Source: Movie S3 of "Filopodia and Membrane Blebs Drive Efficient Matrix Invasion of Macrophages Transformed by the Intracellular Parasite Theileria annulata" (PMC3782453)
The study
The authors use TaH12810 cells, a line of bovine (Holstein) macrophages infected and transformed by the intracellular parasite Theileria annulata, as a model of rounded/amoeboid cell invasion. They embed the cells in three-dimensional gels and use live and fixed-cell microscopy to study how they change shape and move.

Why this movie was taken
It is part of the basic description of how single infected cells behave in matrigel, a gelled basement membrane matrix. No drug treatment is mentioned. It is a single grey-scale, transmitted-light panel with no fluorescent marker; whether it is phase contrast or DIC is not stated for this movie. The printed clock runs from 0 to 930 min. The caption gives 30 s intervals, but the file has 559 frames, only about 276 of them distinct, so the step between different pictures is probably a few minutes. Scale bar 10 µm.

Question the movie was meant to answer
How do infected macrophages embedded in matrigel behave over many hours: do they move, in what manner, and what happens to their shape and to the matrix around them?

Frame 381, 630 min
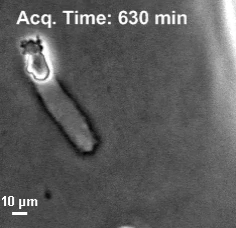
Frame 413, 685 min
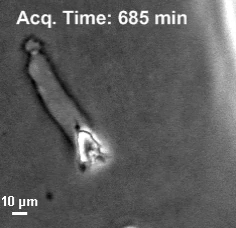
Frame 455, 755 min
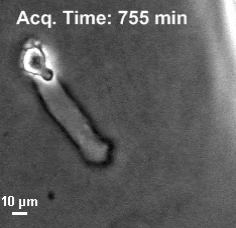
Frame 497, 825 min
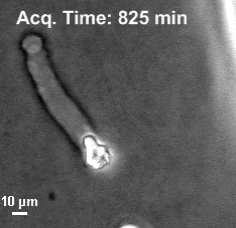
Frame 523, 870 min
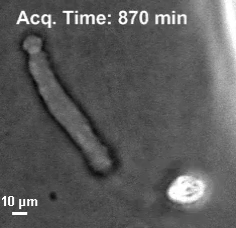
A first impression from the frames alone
The cell returns to the same corner of the end wall for hours, and later leaves on roughly that heading. Seen: at the older end, dark finger clusters repeatedly appear at the same lateral corner rather than along the tunnel axis (about 450, 530, 555, 610 and 740 min). A notch stays open there while the cell is away (630-660 min), and the wall emptied at 755 min is flared on that side. After escape the cell lies to that side, turned away from the tunnel's long axis. The notes mention the notch but do not link corner, flare and exit heading. Inference: the matrix may act as an external memory. A corner softened or opened on one visit could be easier for fingers to enter on the next, so probing is reinforced at one site and biases the exit. A fixed weak spot in the gel would look the same without any memory.

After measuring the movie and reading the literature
Cell favours one tunnel corner, exit differs
One parasite-infected macrophage shuttling in its own gel tunnel poked the same side of one end wall on 13 of 14 visits over about five hours, but that habit broke up before it escaped and its first step out followed the tunnel axis; whether the gel 'remembers' earlier pokes could not be tested with this movie.

A macrophage transformed by Theileria shuttles in a self-made tunnel in matrigel. The first reader saw its fingers return to one corner of an end wall, a notch stay there, and the cell leave that way, and asked whether the gel acts as a memory.

First, the limits. This is one cell and one exit, and no other opened movie can test repetition. Two tests of whether old dents attract new fingers were null at both ends, but they also missed the pit re-use that is plain to see at the far end. They cannot count against memory.

What is seen: at 325-645 min fingers favoured the east shoulder over its mirror side in 13 of 14 visits (9-14 under other settings). I chose that window after looking. The axial sector was weaker in only 9 of 14, the mirror shoulder is used too, and a brighter halo on the east side helps. The preference is missing in the nine earlier visits and holds in 1 of 4 later ones, so over all 27 visits (16 of 27) there is none.

The rest of the chain is weaker. The notch is clear at 625-635 min and gone by 700; the flare at 755 is a second feature on the same side, rounded by 810. Probing began about five hours before the notch, so a visible notch did not start it. Fingers and wall growth within a visit are weakly linked (0.13, p=0.013). In its last two stays the cell probed the other side or all round. Its first exit step was axial (73 deg; axis 57, corner about 20); then the path curved, and the net bearing, 18.6 deg, does match the corner. It left defocused with the in-plane rim closed behind it, perhaps above or below the plane.

At the opposite end a nick seen at 580 min was occupied on 6 of 6 later visits and grew into a bud (by eye). The cell did not leave there. The nearest paper, PMC6175826, describes oscillating protrusions widening pores in plastic gels; what is left here is return to a site after leaving it.

My reading: hours-long, drifting probing of a wall shoulder, with the exit not set by it (about 50%). A gel gradient or weak spot is the main rival (25%); memory steering the exit is unlikely but not excluded (10%). The paper reports shuttling and end-wall growth, not finger sites or exit heading. Beads or a laser-made pit would decide the untested cause.

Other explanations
1. Fixed weak spot or gradient in the gel (about 25%). For: preference precedes the notch; both ends are probed on the image-right side of the axis; the bright gel edge lies to the right. Against: absent at 150-310 min (0 of 9), lost after 680 (1 of 4); the NW offset depends on the chosen axis and halo. No second cell or beads.
2. Matrix memory at the SE corner biasing the exit (about 10%). For: flare on that side; net bearing 18.6 deg; NW pit re-used on 6 of 6 visits shows an opening can be re-entered. Against: notch gone by 700 and flare rounded by 810 min; last visits probe axis, R or all round; first exit step axial; no exit at the re-used NW pit. Not excluded: the dent-to-finger tests have no shown power.
3. Halo artefact as the whole explanation (about 10%). For: L halo brighter in 27 of 27 visits. Against: normalised scores keep the bias, and axial fingers dominate before 325 min under the same asymmetry.
4. Exit decided by depth or the gel boundary (about 40%, compatible with any of the above). For: defocus, closed in-plane rim, 14-18 µm per 5 min with no visible new tunnel. Against: no z data.

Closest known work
PMC6175826 (nearest; opened at passages): cancer cells in plastic basement-membrane/alginate gels make oscillatory protrusions that lengthen and widen before migration, read there as widening pores in stages. Same: repeated protrusion into a yielding site, as at the NW pit. Differs: no cell leaving the site, reversing and coming back. Left as new: 13 of 14 returns to one shoulder by one shuttling cell, and pit re-use across departures.
PMC3782453 (source, opened): shuttling, end-wall extension, filopodia-led pores; no repeat-site analysis.
PMC8257581 (opened at passages): MDCK cells oscillate on tracks and extend visited ground through footprints. Same: growing oscillation, external memory. Differs: surface tracks, no site within an end wall.
PMC10605924 (opened at passages): long dynamic protrusions cross basement membrane; no repeat-visit test in passages read.
PMC3953445 (opened at passages): Theileria macrophage invasion; no repeat-site probing in passages read.

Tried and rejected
Un-normalised ring scores mixed in halo brightness, so normalised scores were used with axis and ring varied. Wall-gain-to-next-finger and bulge-to-finger tests are null at both ends and miss the visible NW pit re-use, so they are withdrawn as evidence against memory. NW angle clustering was strong (flip p<0.001) but axis and wall shading are uncertain. An in-plane breach at the corner was not seen: rim closed after exit. Search for shuttling-tunnel literature returned nothing relevant.

